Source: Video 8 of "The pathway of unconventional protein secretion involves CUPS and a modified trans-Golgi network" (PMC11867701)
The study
The authors ask which Golgi-related membranes and proteins yeast cells use when starvation makes them secrete proteins that lack a signal sequence. They use mutants, secretion assays and fast 3D super-resolution confocal live imaging (SCLIM) of tagged proteins in growing and starved cells.

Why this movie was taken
It is the growth-condition (non-starved) view of two trans-Golgi network proteins, for comparison with starved cells. Living Saccharomyces cerevisiae express Drs2-3xCherry (magenta; a lipid flippase in the membrane) and GFP-Tlg2 (green; a t-SNARE, a membrane fusion protein). Pale or white areas are where the two colours overlap in the view. It is a single panel: a 3D rendering of deconvolved optical sections on a reference grid, with X and Y axes marked; cell outlines are not shown. Images are 4 s apart, played at 20× speed; no clock is printed. One grid unit is 0.408 µm.

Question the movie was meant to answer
In growing cells, how are Drs2 and Tlg2 distributed relative to each other on individual structures, and does this change over time?

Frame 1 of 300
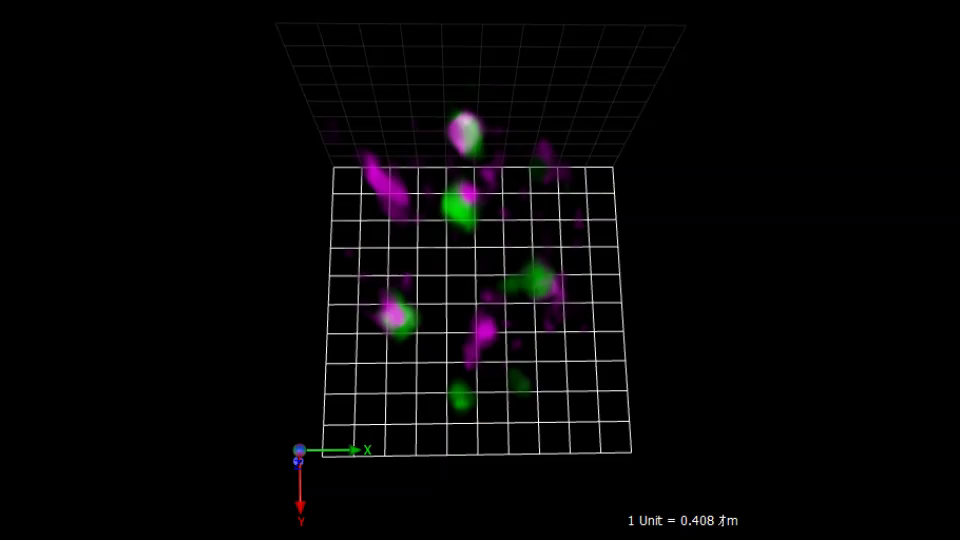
Budding yeast does not stack its Golgi, so each separate body here is probably one trans-Golgi cisterna, or part of one, in the cytoplasm of a growing cell whose outline is not shown. From other work, these cisternae mature: they lose early Golgi proteins, acquire trans-Golgi proteins, and finally break up into carriers. Tlg2 is a t-SNARE that lets vesicles returning from endosomes fuse, and it peaks just before the late marker Sec7 [PMC6703704]. Drs2 flips phosphatidylserine to the cytosolic leaflet, which helps build carriers, and largely colocalises with Sec7 [PMC7615381]. Drs2 should therefore follow Tlg2, but that order is inferred. Tlg2 has also been described as a sub-compartment mostly separate from Sec7 membrane [PMC10361720], so neighbouring zones need not be successive ages. The movie asks whether the two proteins share a membrane, occupy separate zones, or replace one another in well-fed cells, as the baseline for starvation.

At this moment the population is mixed. Several bodies, roughly 0.6 µm across, carry both proteins, but unevenly: in one, a small Drs2 patch sits against a larger Tlg2 domain, while others overlap more broadly with Tlg2 extending to one side. Other bodies show mostly Tlg2, and two elongated ones show mostly Drs2. This fits unsynchronised cisternae at different ages with zoned membranes, though one frame cannot establish order, and overlap along the viewing direction could make neighbours look joined.

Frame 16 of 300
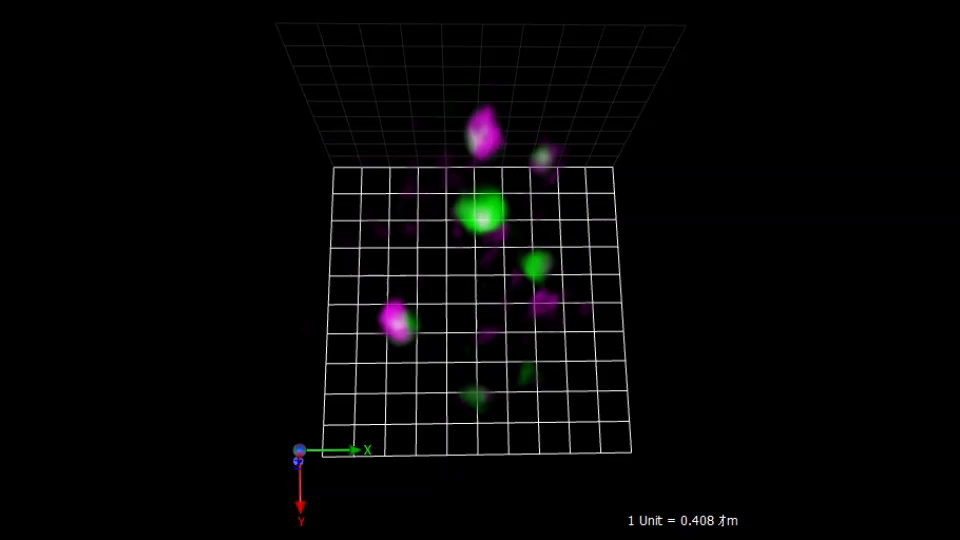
The trans-Golgi membranes are remodelling, and the balance within individual bodies shifts in a way that could fit Tlg2 preceding Drs2. Only one imaging interval, stated as 4 s, separates this view from the first. Two bodies that carried both proteins, the lateral one and the one nearest an edge of the imaged volume (the end body), are now richer in Drs2, which rises from about half of their combined signal to 70-80%, with Tlg2 reduced to a margin or overlap zone. Maturing cisternae would do this by gaining flippase while Tlg2 is recycled away, but neighbouring late-Golgi markers peak roughly 9-24 s apart in other work [PMC10950332], so turning or exchange between touching compartments may contribute to so quick a change.

The two elongated, mostly Drs2 bodies have gone or nearly gone, leaving faint fragments. They were probably late cisternae breaking into carriers, though drifting out of the imaged volume is possible.

Younger membranes may be taking their place: the central body has nearly twice as much Tlg2 signal, with a small region of Drs2 overlap, and a formerly faint body nearby now shows both proteins. The central body's Drs2 patch lies on a different side, so it may have rotated, reorganised or met a neighbour; these two time points cannot distinguish those options.

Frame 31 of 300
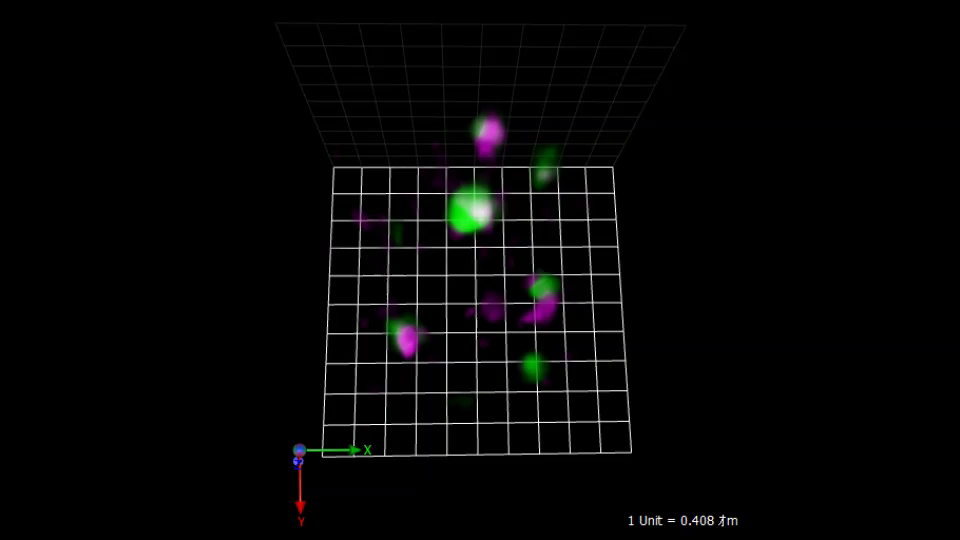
The two proteins stay in adjoining, partly overlapping zones while the trans-Golgi membranes rearrange. On the large central body, the Drs2-Tlg2 overlap has grown brighter and broader on one flank while Tlg2 still fills the rest. This fits a cisterna gaining flippase before it loses its t-SNARE, though reorientation could also expose more of the patch.

The lateral body is still Drs2-rich, but its Tlg2 margin now lies on the opposite side, so the zones have turned or reorganised within one imaging interval. Nearer the other side, a Tlg2 body has come up against a separate, now elongated Drs2 body. Their limited overlap suggests contact between two compartments, and fusion is not shown. A small Tlg2 body below has brightened, probably a younger cisterna recruiting t-SNARE, while another Tlg2 body beside it has almost gone without ever becoming Drs2-rich.

The small body nearest the end body has shifted from mixed to mostly Tlg2, so a one-way reading from Tlg2 to Drs2 does not hold for every membrane.

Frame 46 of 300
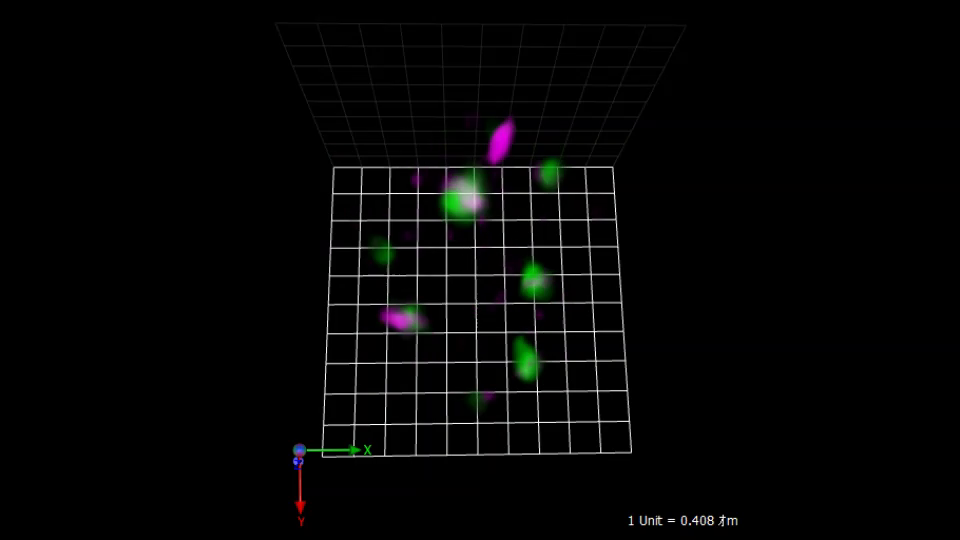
The trans-Golgi membranes are turning over at different ages, and the end body has lost its Tlg2 margin and is now a compact, elongated, almost purely Drs2 body. Recycling of the t-SNARE from a late cisterna would do this, but nearly all the Tlg2 went within one 4 s interval, so separation of two touching compartments, or replacement by another body, is at least as likely. The large central body fits an earlier step, since its Tlg2-only zone has shrunk and dimmed while the Drs2 overlap covers more of it.

The Drs2 body touching a Tlg2 neighbour has gone, as has the faint one beside it, probably dispersed into carriers. That neighbour now has an overlap zone, from fresh Drs2 recruitment or from merging; neither is resolved. The lower Tlg2 body has lengthened and gained slight overlap, and a faint Tlg2 body has brightened, as expected of younger cisternae. The lateral body keeps its two zones despite reorienting.

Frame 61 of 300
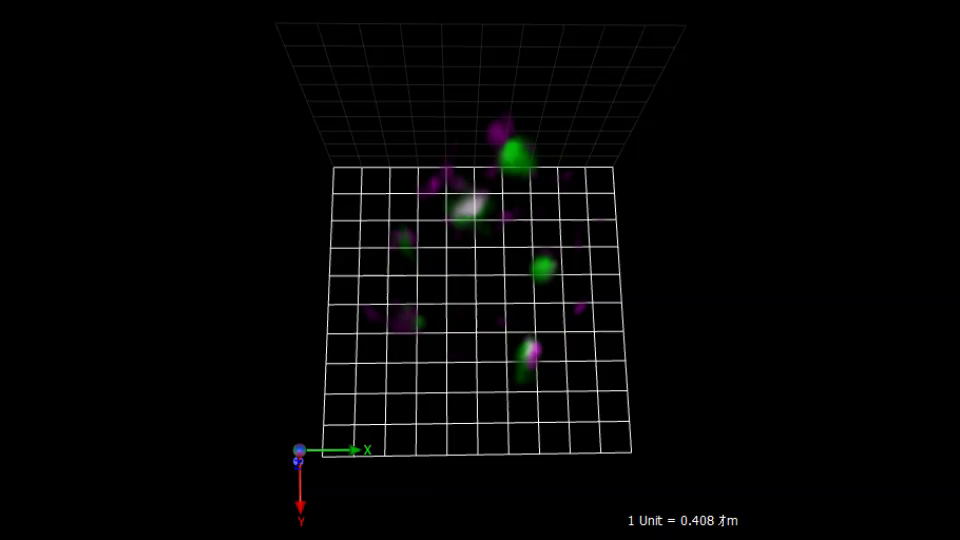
A younger trans-Golgi membrane appears to be acquiring Drs2 while most of its neighbours dim. The lower body gives the best view of arrival: it was mostly Tlg2 with slight overlap, and now has a distinct Drs2 patch along one flank and weaker Tlg2. This fits flippase recruitment into a local zone, though a Drs2 membrane docking there would look similar. Its Drs2 rises against the trend, since the summed signal of both proteins has roughly halved in this one image. Such a shared drop may partly be poorer capture, so fading of any single body is weak evidence of maturation. The central body is smaller, with overlap now filling most of it and only a thin Tlg2 margin left.

The Drs2 end body has dimmed and rounded, and the lateral one has become faint and diffuse with a small Tlg2 spot at its edge. They could be late cisternae breaking into carriers, within the general dimming. Small Drs2 spots near the central body could be such carriers, but their origin is not resolved.

A bright Tlg2 body now abuts the Drs2 end body; it may be the nearby Tlg2 body that vanished from its former place, or newly assembled. The body beside the lower one has lost most of its overlap and is again mainly Tlg2, so the overlap noted there may have been contact or a transient zone rather than steady maturation.

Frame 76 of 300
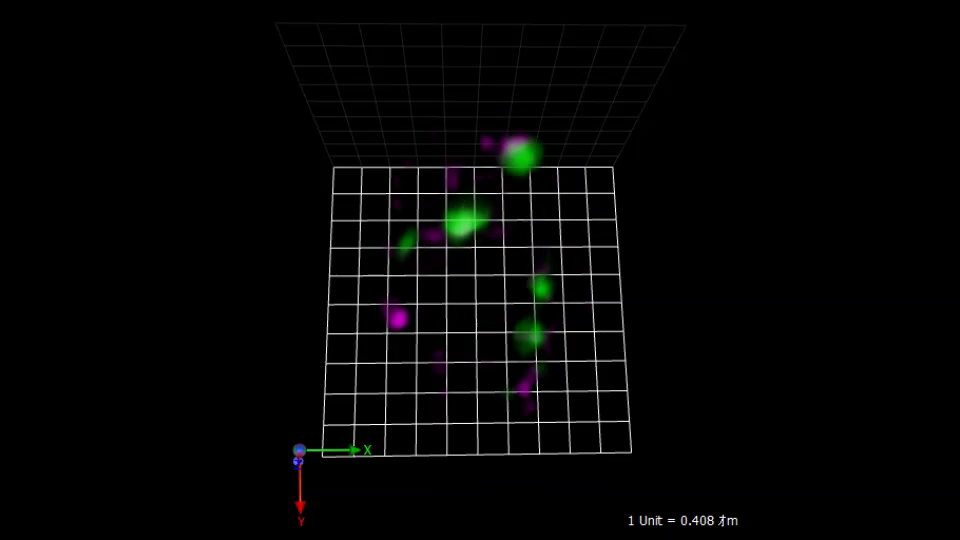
The two proteins are partitioning between neighbouring membranes faster than a simple one-way ageing sequence would suggest. The central body, which was almost filled by overlap, is now strongly Tlg2 with only a slight Drs2 contribution: its Tlg2 has doubled while its Drs2 has halved. A cisterna that keeps maturing should not do this, so probably a Tlg2-rich membrane joined or replaced it as the Drs2 membrane left; the small Drs2 pieces beside it fit that but do not prove it. The lower body has similarly lost its Drs2 flank, and a Drs2 fragment now lies just beyond it, which suggests separation of a Drs2 domain or of a docked compartment. Total Tlg2 signal has also partly recovered, so the preceding dimming was brief and does not by itself mean membrane was lost.

At the end body, Drs2 now caps and partly overlaps the Tlg2 membrane, leaving a small separate Drs2 spot. This could be contact, merging or local recruitment.

The lateral body has become compact, bright and almost purely Drs2 without its Tlg2 spot, so it was probably not breaking up, unless a new body has taken its place.

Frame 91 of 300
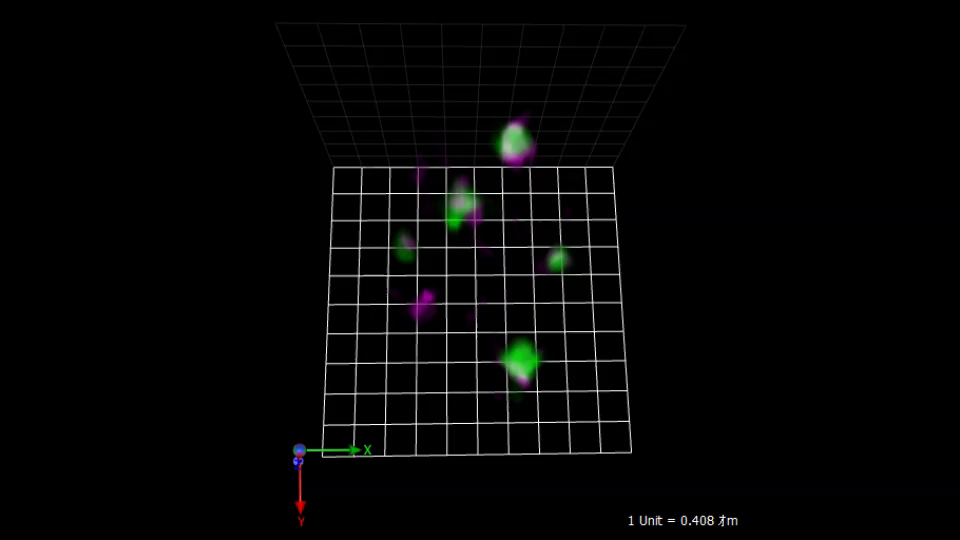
Drs2 is joining, or coming to lie against, Tlg2 membranes at several places. All five Tlg2-containing bodies now carry more Drs2 overlap, while the lateral Drs2-only body has dimmed and stretched into two lobes, so a general rise in Drs2 signal is unlikely. This fits flippase reaching membranes that already hold the t-SNARE.

The route may differ between bodies. The lower one has shifted toward the Drs2 fragment beyond it; that fragment is gone and a Drs2-containing zone caps that side, suggesting docking or merging. Tlg2 there has brightened too, so this is not simple exchange of one protein for the other. At the end body, the Drs2 cap has become broad overlap with Drs2-only margins at both ends, and the separate spot has vanished.

The central body now has a Tlg2 lobe, a Drs2 lobe and overlap between them. This rapid return weakens my suggestion that its Drs2 membrane had left; zones may have rearranged or touching compartments shifted. The lateral body's lobes could mean tubulation or fragmentation.

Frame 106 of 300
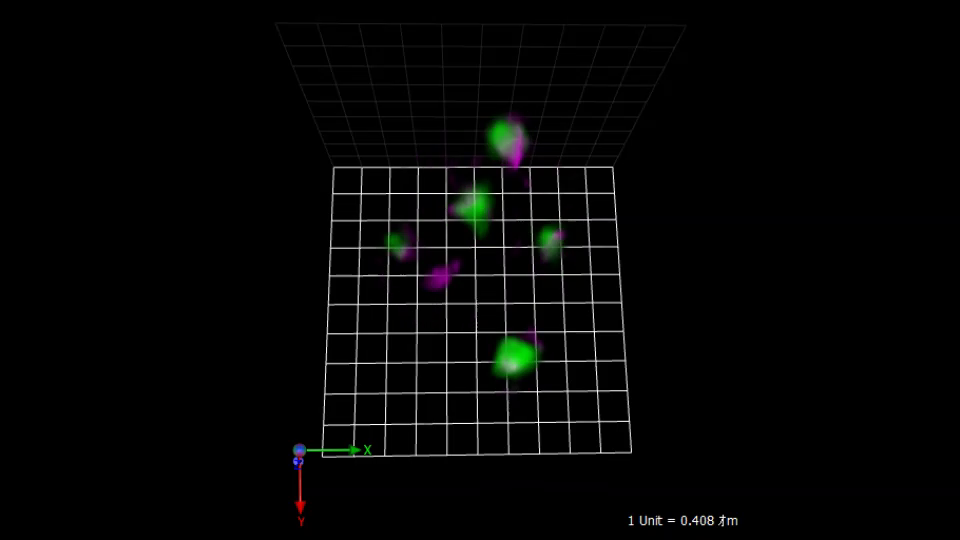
The trans-Golgi membranes are keeping Drs2 and Tlg2 in adjoining zones rather than blending them, even where the two had seemed to merge. At the end body, broad overlap has resolved into a Tlg2 domain and a Drs2 flank with a mixed strip between. The proteins may have re-sorted within one cisterna, or two attached compartments may have turned so that they no longer overlap along the viewing direction. The joining proposed in the last note is therefore less certain.

The central body has lost most of its Drs2-only membrane and is again Tlg2-rich, with overlap and a small Drs2 spot on one side. The lower one has lost its Drs2 tip but keeps Tlg2 and some overlap; faint Drs2 now lies on the opposite side. The small body nearest the lateral one now shows its Drs2 as a distinct flank, but both proteins have strengthened and Drs2 stays about a third of the total, so it has re-zoned rather than matured. The small body on the opposite side has likewise gained a Drs2-only patch at one edge.

The lateral Drs2 body has moved but stays whole, with a narrow extension, favouring a tubule or bud over fragmentation so far.

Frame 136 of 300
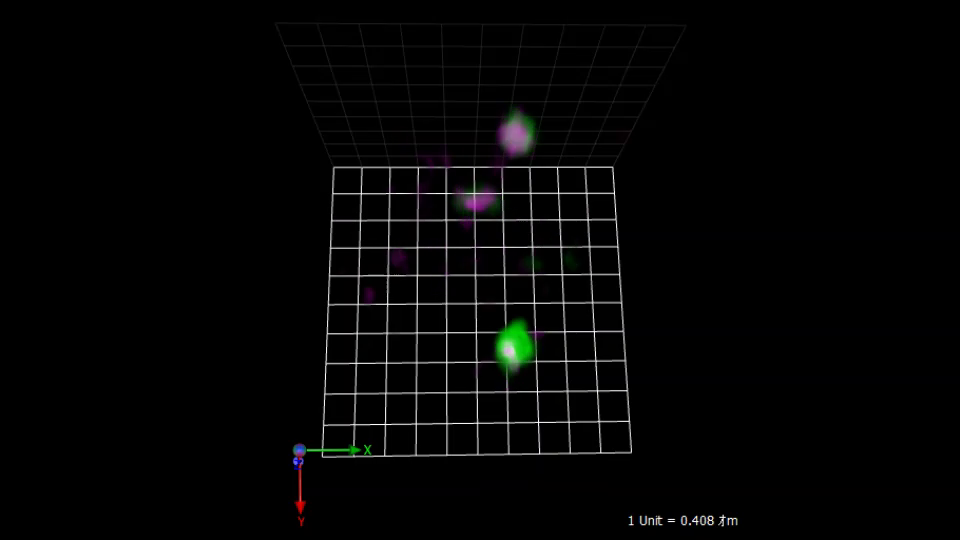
Several trans-Golgi membranes are reaching the late, Drs2-rich state together, and the oldest are disappearing. The central body first gained strong Drs2 overlap inside its Tlg2 domain, then shrank to a flattened Drs2-rich body with only a weak Tlg2 rim. The small body nearest the lateral one lost Tlg2 first, leaving faint Drs2. This order fits flippase recruitment followed by t-SNARE recycling. The end body has also gone from a Tlg2 domain with a Drs2 cap to broad overlap, though turning could contribute.

The lateral Drs2 body dwindled to small spots and then vanished from its place, so my preference for a tubule over fragmentation was probably wrong; carriers are a likely product, but their fate is unresolved. The small body on the opposite side became Drs2-rich, yet left only faint Tlg2 traces, so not every body ends as Drs2 alone.

The lower body is more strongly Tlg2-rich than before, with a compact overlap spot, so the Tlg2 losses elsewhere are local. General fading still matters for weak Drs2 remnants: summed Drs2 is now about a quarter of its starting level and Tlg2 just over half, so some of the faintest spots may have been lost to bleaching or to limited sensitivity.

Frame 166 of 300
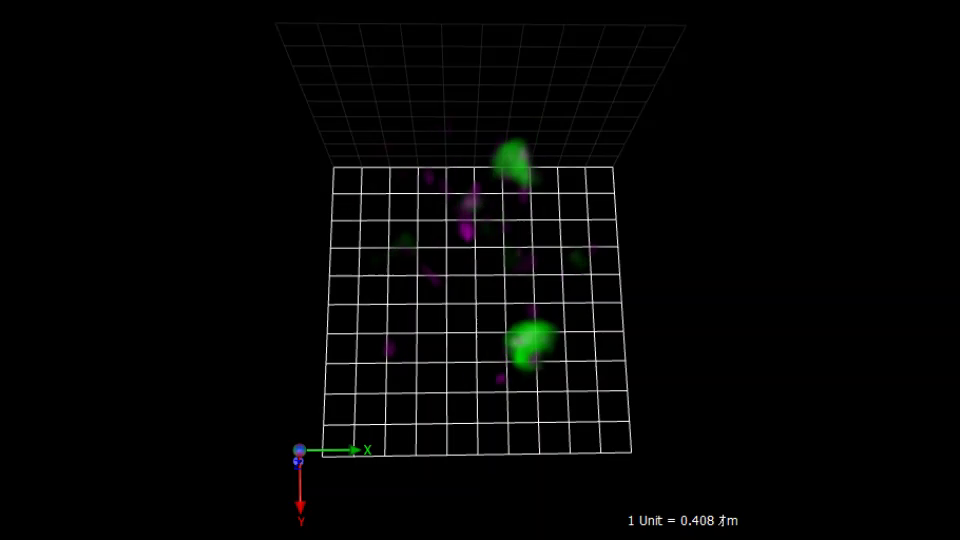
The large trans-Golgi bodies have abruptly lost Drs2 signal while keeping Tlg2, and at the end body this runs opposite to the expected ageing order. That body first gained Drs2-only margins around a bright overlap, then became almost wholly Tlg2, with a sliver of overlap and a small Drs2 spot just outside. Drs2 may have left in carriers while Tlg2 membrane stayed, or a younger Tlg2 compartment may have replaced the older one; the handover is not resolved. The lower body lost about two-thirds of its Drs2 over the same interval and the cell's summed Drs2 more than halved, so a brief cell-wide dip or poorer capture could contribute. My earlier grouping of the end body with membranes becoming Drs2-rich together was therefore premature.

The central body, by contrast, behaves like a late cisterna coming apart. It faded into weak adjoining Drs2 and Tlg2 zones, and a string of Drs2 pieces now lies there, with only faint overlap in one. These could be tubules or carriers, or newly arrived Drs2 membrane.

The lower body has broadened and stays strongly Tlg2-rich, but its bright overlap spots have weakened. Small Drs2 spots nearby may have detached from it, though no budding is visible.

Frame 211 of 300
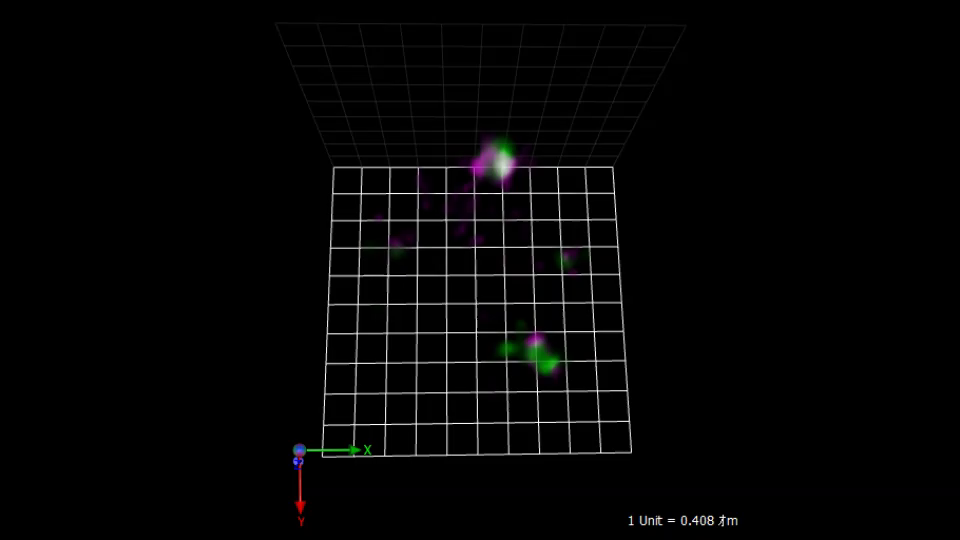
The end body's nearly pure Tlg2 state was momentary: within one interval it turned mostly Drs2-rich with a Tlg2 rim, and it now has a bright mixed zone between a Tlg2 cap and a Drs2 lobe. Drs2 went from over half of its signal to about a sixth and back to two-thirds over three successive images. Orderly arrival of flippase on one maturing cisterna seems too slow for that, so attached compartments turning or exchanging, or a passing Drs2 dip, fit better. The renewed overlap could mean further Tlg2 delivery, merging, or zones turning into line with each other.

The lower body stretched into a tapering Tlg2 extension and then shrank, leaving a small Tlg2 piece beside a main body now capped by Drs2. Its Tlg2 signal fell to about a quarter, which accounts for most of a near-halving across the cell. Tubulation and fission would fit, with the flippase concentrating locally. Drs2 was brighter at the opposite end shortly before, so this zone is mobile or short-lived.

The central string of Drs2 pieces has dispersed into faint spots, supporting late-cisterna breakup rather than newly arriving membrane. Two small side bodies still pair weak Tlg2 with adjoining Drs2.

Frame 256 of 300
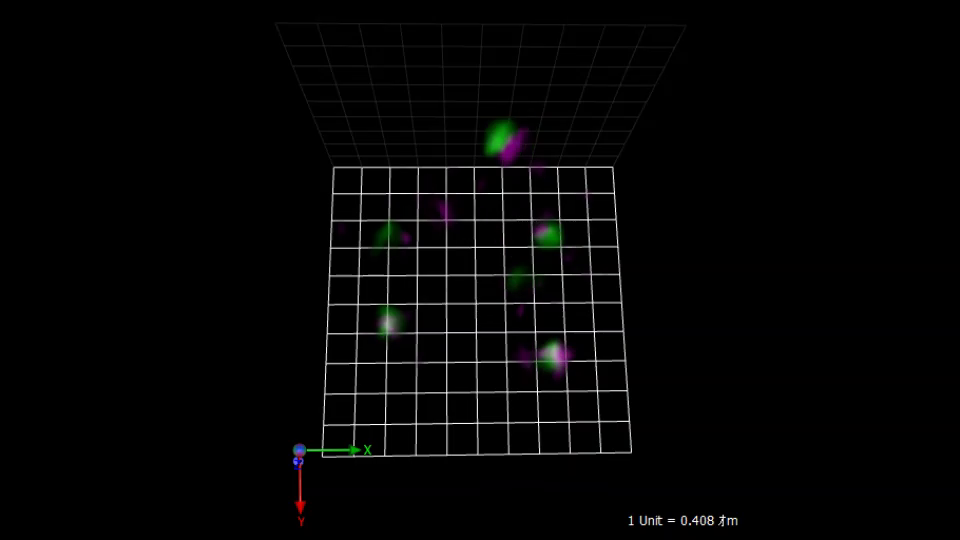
The growing cell is partly rebuilding its trans-Golgi population after a low point, as new Tlg2 membranes appear or brighten and then carry Drs2. Summed Tlg2 about doubled in the last interval, yet remains under half of its starting level. The clearest case is one of the weak side bodies: its Tlg2 has strengthened, and a Drs2 patch now sits on the flank facing where a separate Drs2 spot lay just before. That spot is gone, so docking or merging is as plausible as local recruitment of flippase.

The lower body has gained a bright overlap zone and a Drs2 margin as its Tlg2-only area shrank, which fits maturation. On the opposite side, though, a newly visible body went from weak adjoining zones to mostly Drs2, then to broad overlap within Tlg2, so t-SNARE delivery or contact with a Tlg2 membrane is likely.

The end body lost its mixed zone, dimmed, and is now bright Tlg2 flanked by a distinct Drs2 strip. This further return to Tlg2 again argues against one-way maturation there; attached compartments exchanging or reorienting fit better. With roughly 4 s between images, the handovers themselves go unseen.

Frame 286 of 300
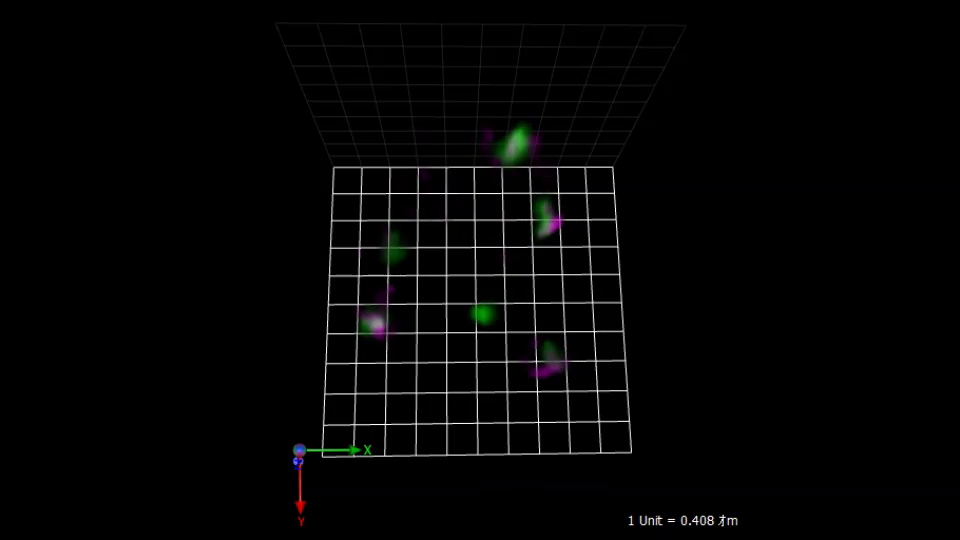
The trans-Golgi membranes keep Drs2 and Tlg2 in adjoining zones, but where and how far these overlap changes within seconds. The end body regained bright overlap beside a Drs2 lobe, then lost most of that lobe, leaving Tlg2 with a mixed core and faint Drs2 on both sides. The side body's Drs2 patch was replaced by Drs2 on the opposite flank, now joined to Tlg2 by a mixed strip. A separate Drs2 spot that lay just beyond this body one image ago has vanished as its Drs2 about doubled, so docking is possible; rotation or re-sorting could also do this, and the earlier patch need not mean stable merging.

The lower body dimmed and lost most of its overlap, keeping weak Tlg2 with Drs2 curved along one edge, probably a late cisterna shedding membrane. Across the cell, the mixed body became mostly Drs2 and then regained Tlg2, which again argues against a strictly one-way sequence.

A compact, almost pure Tlg2 body has appeared near the cell's middle. It could be a younger cisterna, or the diffuse Tlg2 membrane nearby condensed and displaced.

